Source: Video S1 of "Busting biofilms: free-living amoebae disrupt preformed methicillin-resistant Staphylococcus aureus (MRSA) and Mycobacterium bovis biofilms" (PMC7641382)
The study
The authors grow biofilms of two pathogenic bacteria, methicillin-resistant Staphylococcus aureus (MRSA) and Mycobacterium bovis, add free-living predatory amoebae of five species or their cell-free supernatants, and test what happens to the biofilms.

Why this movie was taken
It accompanies the confocal imaging of preformed MRSA biofilms with live amoebae. MRSA strain AH1726 expresses GFP (green = bacteria) and was grown for 24 h at 37 °C in a glass-bottom chamber slide; the medium was then replaced with starved amoebae. No label is described for the amoebae, so they have no colour of their own. Single panel, confocal time-lapse. The file's caption is empty and does not name the species; the text cites the video for Acanthamoeba lenticulata and A. polyphaga, so it is probably one of these. Images were acquired about every 1.6 s and the video is displayed at 33 frames per second. Time since the amoebae were added is not stated; no clock or scale bar is visible.

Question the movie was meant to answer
How do the amoebae behave in a preformed MRSA biofilm, and does the distribution of the green bacteria change over time, and where?

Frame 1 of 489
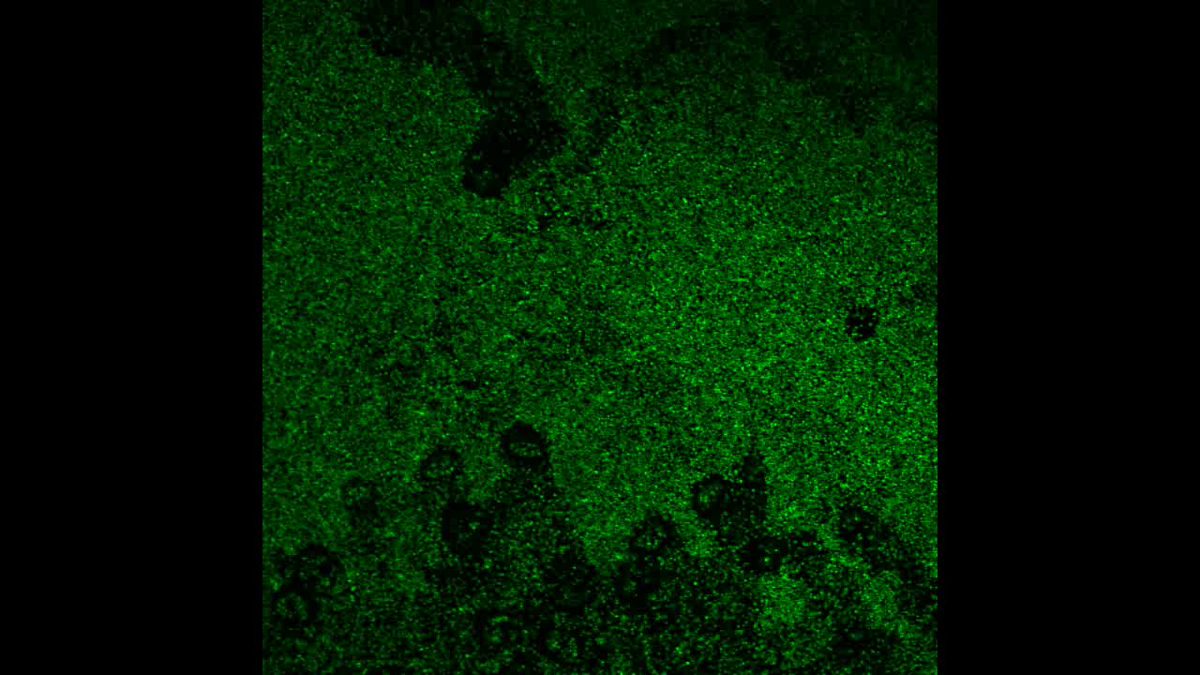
The system is a predator loose in its food: a day-old MRSA biofilm, in which GFP-expressing cocci sit packed in a self-made matrix, and starved, probably Acanthamoeba, trophozoites that carry no label and so appear as GFP-free silhouettes. In other work, these amoebae crawl by actin-driven pseudopods, engulf bacteria by phagocytosis and digest them in acidic food vacuoles, and they also secrete hydrolases. A biofilm matrix can hinder phagocytes, so the experiment asks whether the amoebae can enter this one and remove bacteria, and whether any loss follows their paths.

The encounter has already begun. MRSA still forms a nearly continuous lawn across the centre, but a dozen or so rounded amoeba-sized gaps lie mostly along one margin. Several enclose specks or small rings of GFP, consistent with bacteria in food vacuoles, although cocci above or below the cell could look the same in a thin optical section. Behind this loose front the lawn is patchy, with dense islands left standing, which suggests grazing. On the opposite side, a GFP-poor lane ends in a rounded gap, perhaps one amoeba at the head of its cleared track; a lone gap sits within intact lawn. The dimmer far corner may simply be thinner or out of focus. One frame cannot separate feeding from pushing bacteria aside or gaps in original growth.

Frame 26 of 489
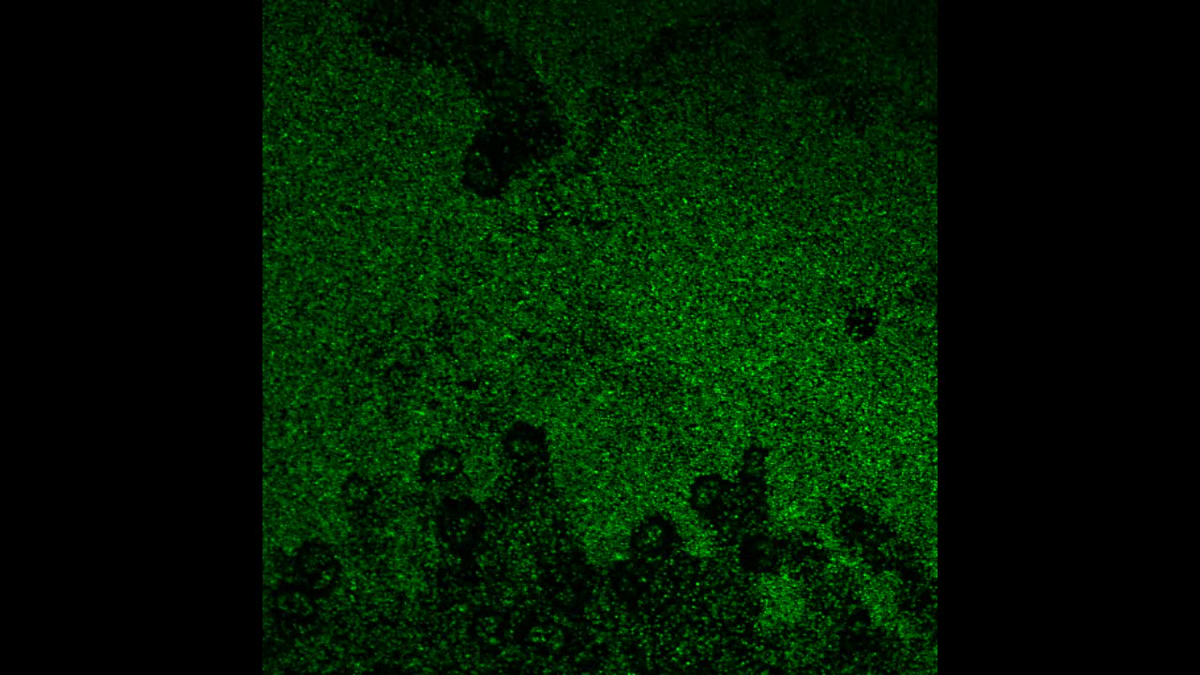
Over roughly 40 s, the amoebae work mostly in place: their interiors rearrange faster than their bodies travel. Along the loose front, GFP specks and rings inside several silhouettes change pattern while the cells shift by less than a body width. The clearest advance is at the tip of a close pair near the front's far end, where the outer cell rounds up and pushes into the lawn by about a third of its own width. This supports living, deforming amoebae rather than fixed holes in the biofilm. Moving cytoplasm probably carries bacteria-filled vacuoles around, although pseudopods sliding over cocci in the optical section could produce similar changes.

At the head of the cleared lane, an oval outline with internal specks becomes clearer, strengthening the idea that an amoeba sits there, yet the lane has not visibly lengthened. Slow progress could reflect pausing to feed or resistance from the matrix. The lone gap in intact lawn keeps its outline and specks, so it may be a resting cell, a cyst or an original hole.

MRSA cover has not measurably retreated; slight dimming across the far lawn is more likely bleaching or focus than killing.

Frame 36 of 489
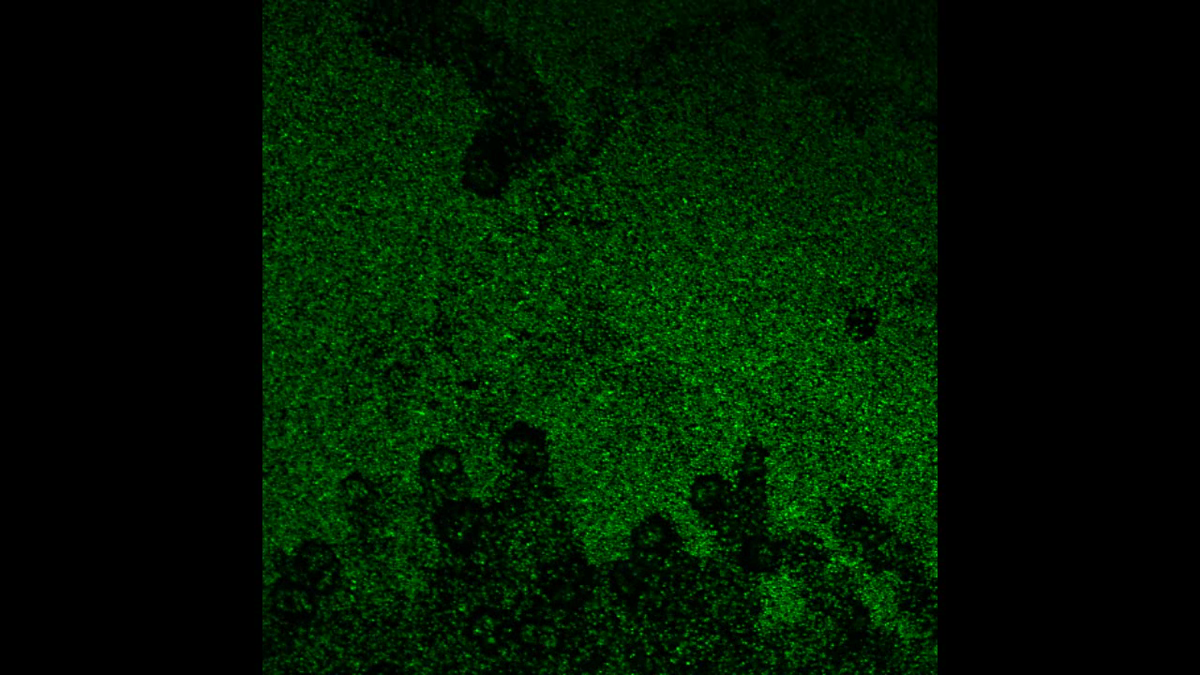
The amoebae keep deforming where they are, and the MRSA away from them stays put. In these roughly 16 s, silhouettes along the loose front reshape their edges and rearrange their internal GFP specks. A few edges nudge into the lawn by a small fraction of a body width, probably as pseudopods probe or pull at the matrix. No new patch clearly opens, and the lane's head does not advance, although its internal GFP pattern shifts and fades.

In the far lawn, GFP dims gradually while the same bright points hold their positions. Non-motile cocci held in matrix would behave this way, so the fading again fits bleaching or focal drift better than bacterial removal. The lone gap also keeps its specks in nearly fixed places, unlike the front cells, which makes an actively feeding trophozoite there less likely; a cyst or a hole in the lawn fits better.

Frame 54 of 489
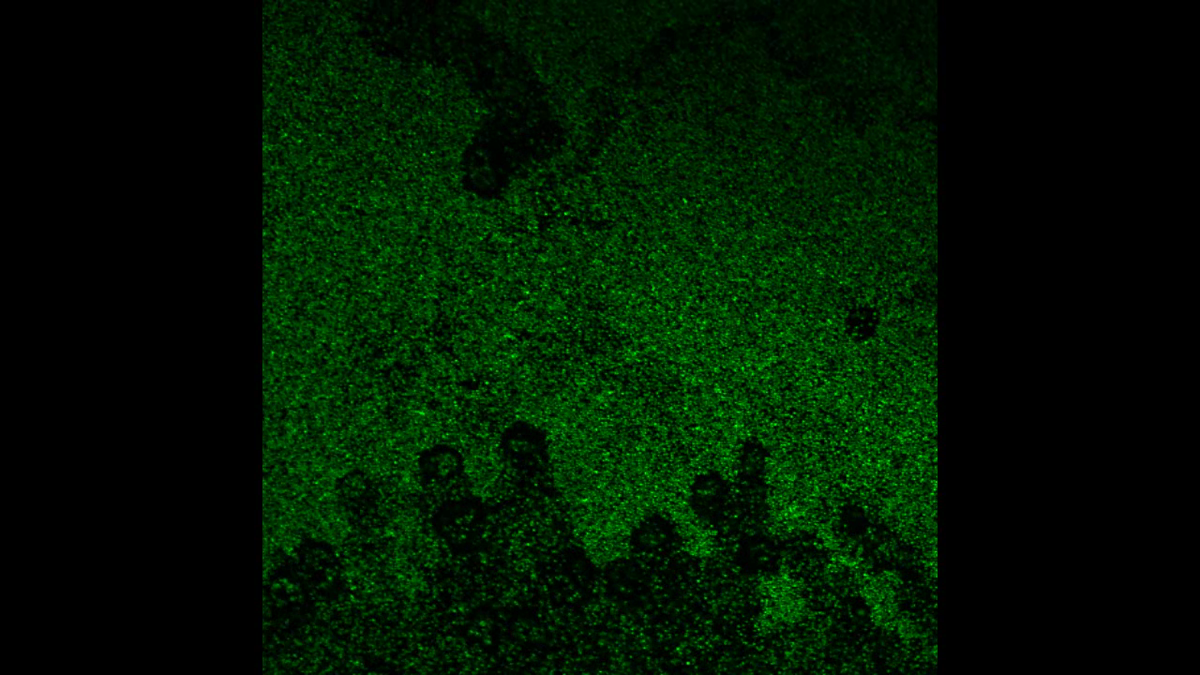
The amoebae are still remodelling themselves faster than they clear MRSA, and over about 29 s activity is greatest among cells in and behind the front. One just behind it changes from a ragged silhouette to a smoother oval with GFP inside, probably by retracting pseudopods and redistributing its contents. The neighbouring pair near the front's end also reshapes, while ring-like outlines deeper in the thinned zone fade, as if those cells moved or changed height relative to the optical section.

The two leading cells beside the oval stay nearly stationary, capping strips of sparse GFP that run back into the thinned zone. This layout fits tracks left by earlier advance, although the advance itself was not seen. Scattered GFP in these strips suggests incomplete removal, or bacteria above or below the amoebae's path.

The lane-head cell alters its internal outline without lengthening the lane. Intact lawn, dense islands and the lone gap persist, so no measurable net clearance is visible.

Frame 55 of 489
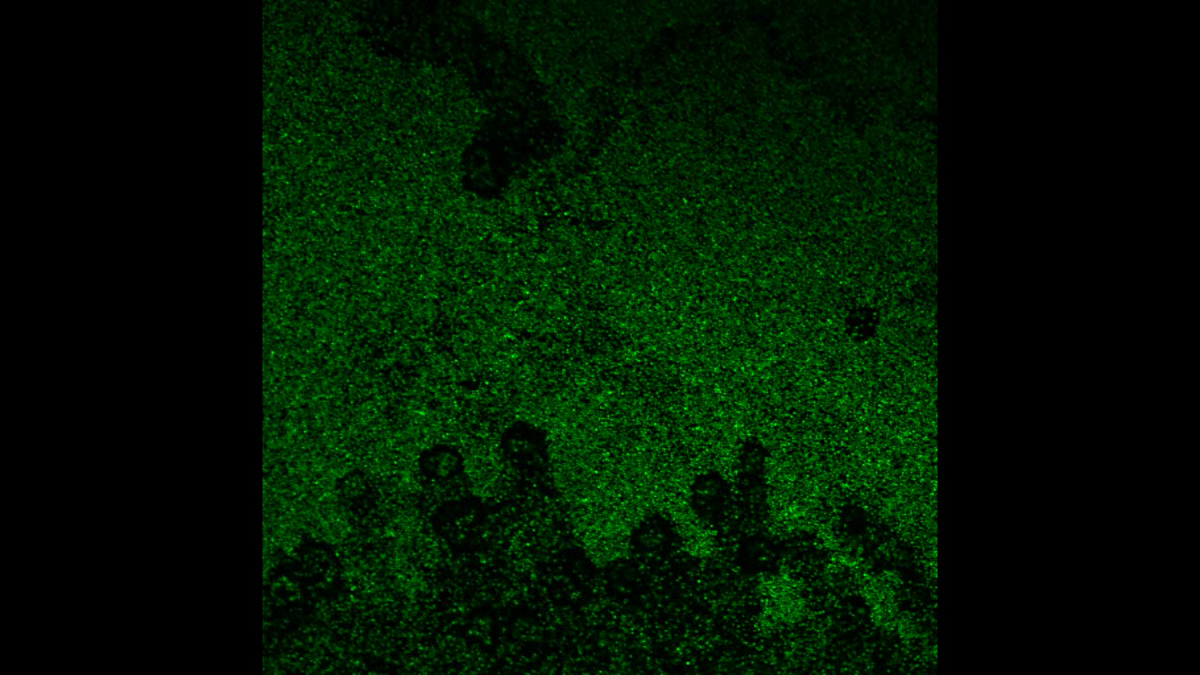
Neither the amoebae nor the MRSA changes its overall arrangement in this single step of about 1.6 s. The leading amoebae, lane head and surviving bacterial islands hold their positions. Bright points in the intact lawn also stay put, as expected for non-motile cocci held in matrix. The lone gap keeps its outline and internal specks, which still gives no sign of an active trophozoite.

Faint GFP inside several silhouettes differs, and the oval cell just behind the front has a less distinct rim. The central lawn, however, dims by about 5% in the same step, where no amoeba is near. A change that reaches lawn and amoebae together is better explained by a small jump in focus or illumination than by cytoplasm moving in one cell, so it says nothing about that cell's pseudopods. Any clearance must be slower than this interval can resolve.

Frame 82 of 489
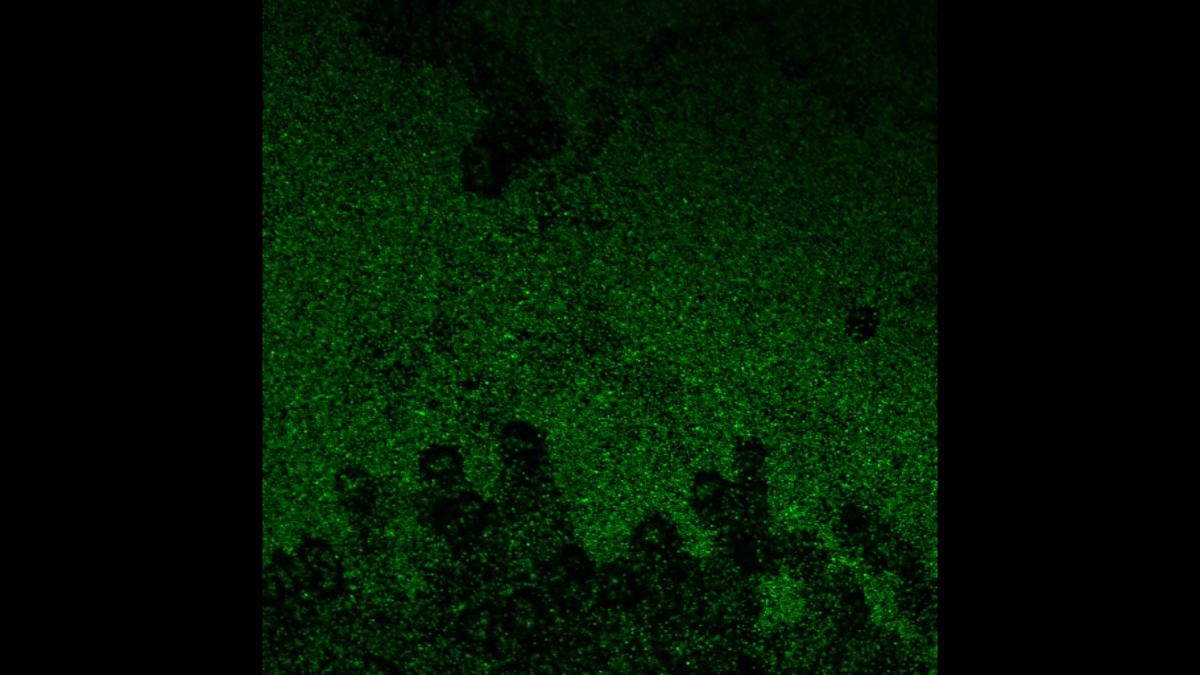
The amoebae keep reorganising their contents over about 43 s while the front stays almost where it was. The foremost cell holds a dark cap toward the lawn, with a patch of GFP behind it that dims slightly and recovers. The cap could be organelle-free cytoplasm pressed against the biofilm, with vacuoles held behind it, but its edge has not gained ground. That suggests pushing or feeding against a matrix that yields slowly, though the cell's height in the optical section could look similar.

Cells behind the front also remain active. Ring-like outlines re-emerge in the thinned zone, so the amoebae there probably shifted relative to the optical section rather than leaving, and a faint cell at the front's flank becomes more distinct. The oval cell keeps its dark rim for most of the interval, then smears sideways along the front and loses its clean outline, as if it were starting to spread.

The lawn's wedge between leading cells and the dense islands persist. The lane head reshapes without advancing, and the lone gap is unchanged. Lawn-wide dimming without displaced cocci still argues against clearance at a distance.

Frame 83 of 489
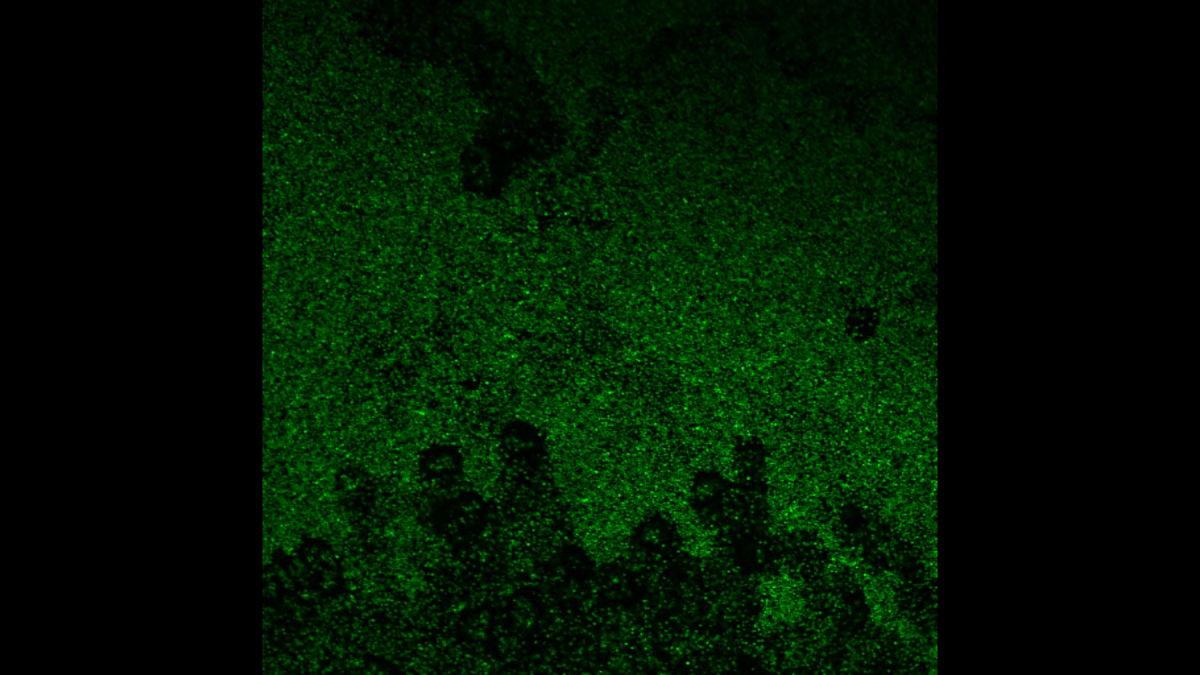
Neither the amoebae nor the MRSA lawn moves measurably in this single step of about 1.6 s, but the lawn's GFP jumps. Its central part brightens by about 8% at once, and the parts toward the far flank of the front hardly at all, while the cocci keep their pattern. Bacteria cannot regain signal that fast. Focus or illumination that varies across the field therefore contributes to lawn brightness, and at least part of the dimming seen so far need not reflect either killing or bleaching.

Small GFP differences inside the foremost cell, the oval cell behind it and the cell at the front's flank are no larger than in an ordinary step, so they cannot be read as vacuoles moving or as separate engulfment events. The paired cells at the front, the lane head, the lone gap and the surviving islands hold their places, so no clearance is resolved.

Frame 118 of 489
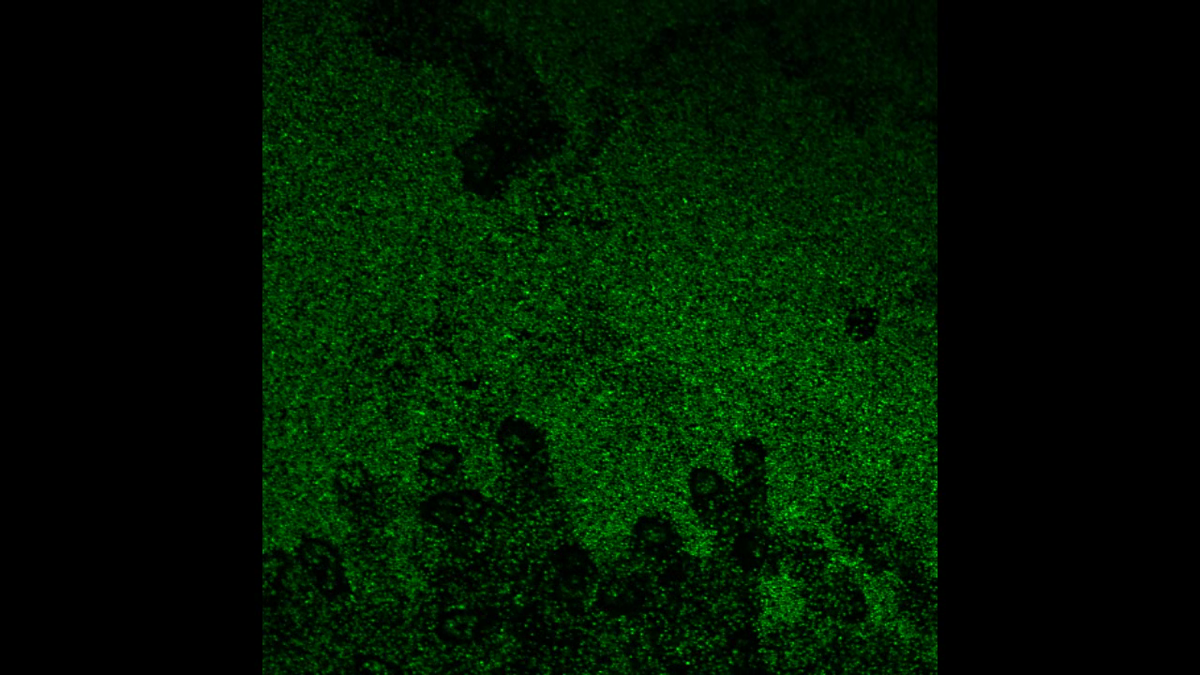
The amoebae now hold new shapes as well as shuffling their contents, and some appear to press slightly into the biofilm. Over about 56 s, the oval cell behind the front flattens into a broad ellipse parallel to it. The change lasts through the second half of the interval, so it is probably real cytoskeletal remodelling. The amoeba at the near end of the front also becomes a slanted oval.

The foremost cell and the inner member of the pair each edge into the lawn by a small fraction of a body width. The lane head bulges sideways too, without lengthening the lane. Slow actin-driven pushing, with or without engulfment, could do this.

Several amoebae show GFP specks inside a GFP-poor rim. This fits vacuole-rich endoplasm within clear ectoplasm, although cocci above or below could contribute. Meanwhile GFP in the central lawn climbs by about an eighth, in small abrupt steps and with the cocci still in place. This supports focus or illumination, rather than killing, as the cause of the earlier dimming. The islands, the lawn away from amoebae and the lone gap persist, so any new MRSA loss is confined to amoeba edges.

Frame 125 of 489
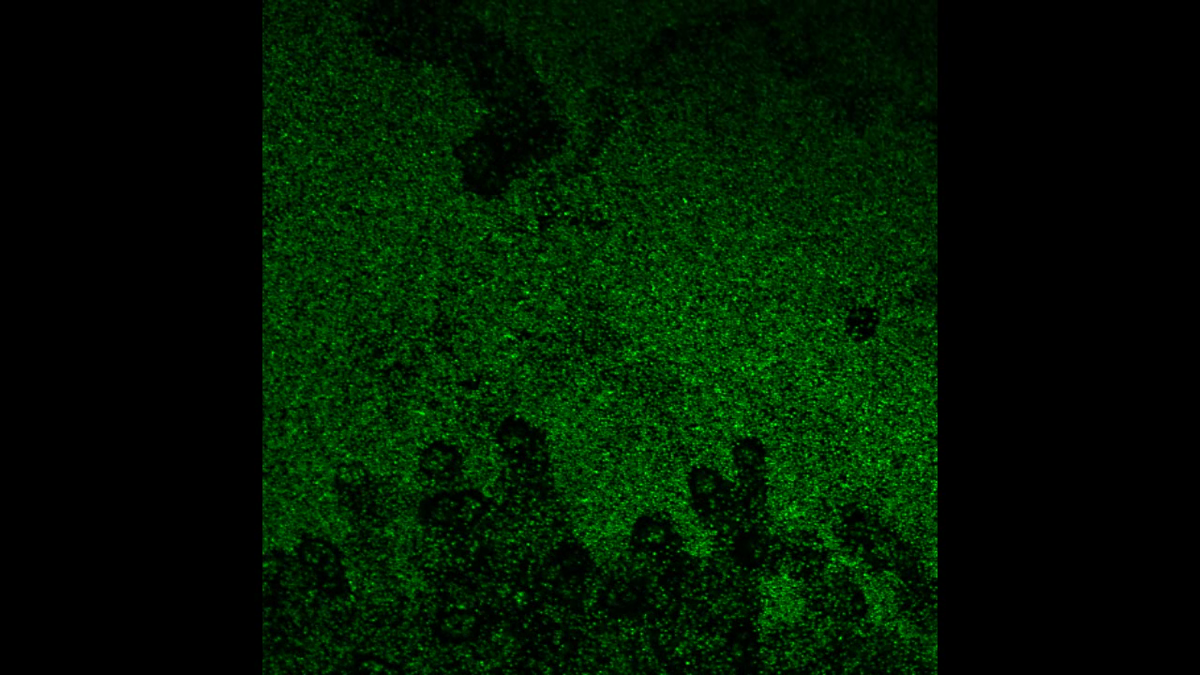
The amoebae hold the shapes they have just taken and churn their contents over about 11 s, without advancing measurably into the MRSA. The broad elliptical cell behind the front keeps its form and its dark rim, which supports real cytoskeletal remodelling there. The near-end amoeba also keeps its slanted oval outline, while the GFP specks inside it change places.

The inner member of the pair still surrounds a bright GFP patch with a GFP-poor rim, and the foremost cell still shows a dark edge toward the lawn with specks behind it. In other work, particles in Acanthamoeba cytoplasm are actively driven, largely by myosin II (PMC5155589), so streaming endoplasm could shuffle bacteria-filled vacuoles this way. A small change in cell height relative to the optical section would look alike, and neither uptake nor digestion can be inferred from it.

Cocci in the open lawn stay fixed, and the lone gap keeps both its outline and its specks, unlike the restless front cells. The lane head and surviving islands hold too, so no new clearance is resolved.

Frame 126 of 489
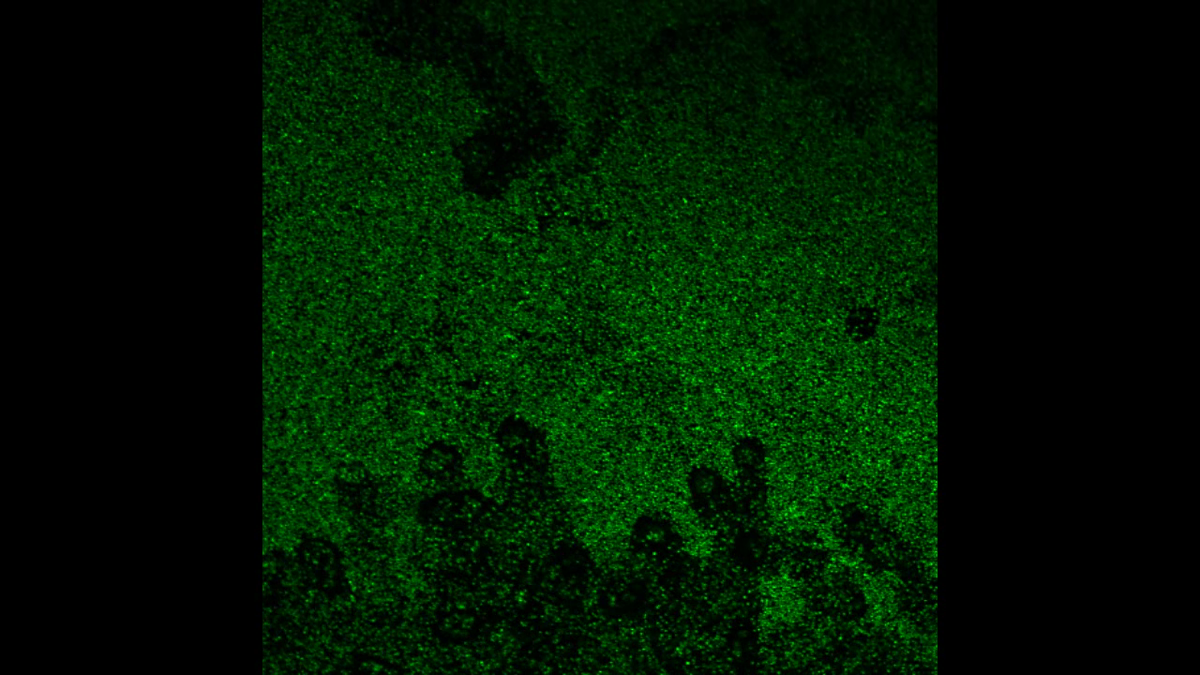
Neither the amoebae nor the MRSA changes its overall arrangement in this single step of about 1.6 s. The foremost cell, the pair, the lane head and the surviving bacterial islands hold their places, and cocci in the open lawn keep their pattern, as expected for non-motile bacteria held in matrix. The lone gap also keeps the same outline and internal specks, so it still shows no sign of an active trophozoite.

Faint GFP within and around most amoebae differs, including along the rim of the broad elliptical cell and at the flank cell. The central lawn dims by about 5% in the same step, however, and cells far apart change together. A small jump in focus or illumination explains this better than vacuoles moving in every cell at once, so it gives no reason to doubt the ellipse. No engulfment or new clearance is resolved.

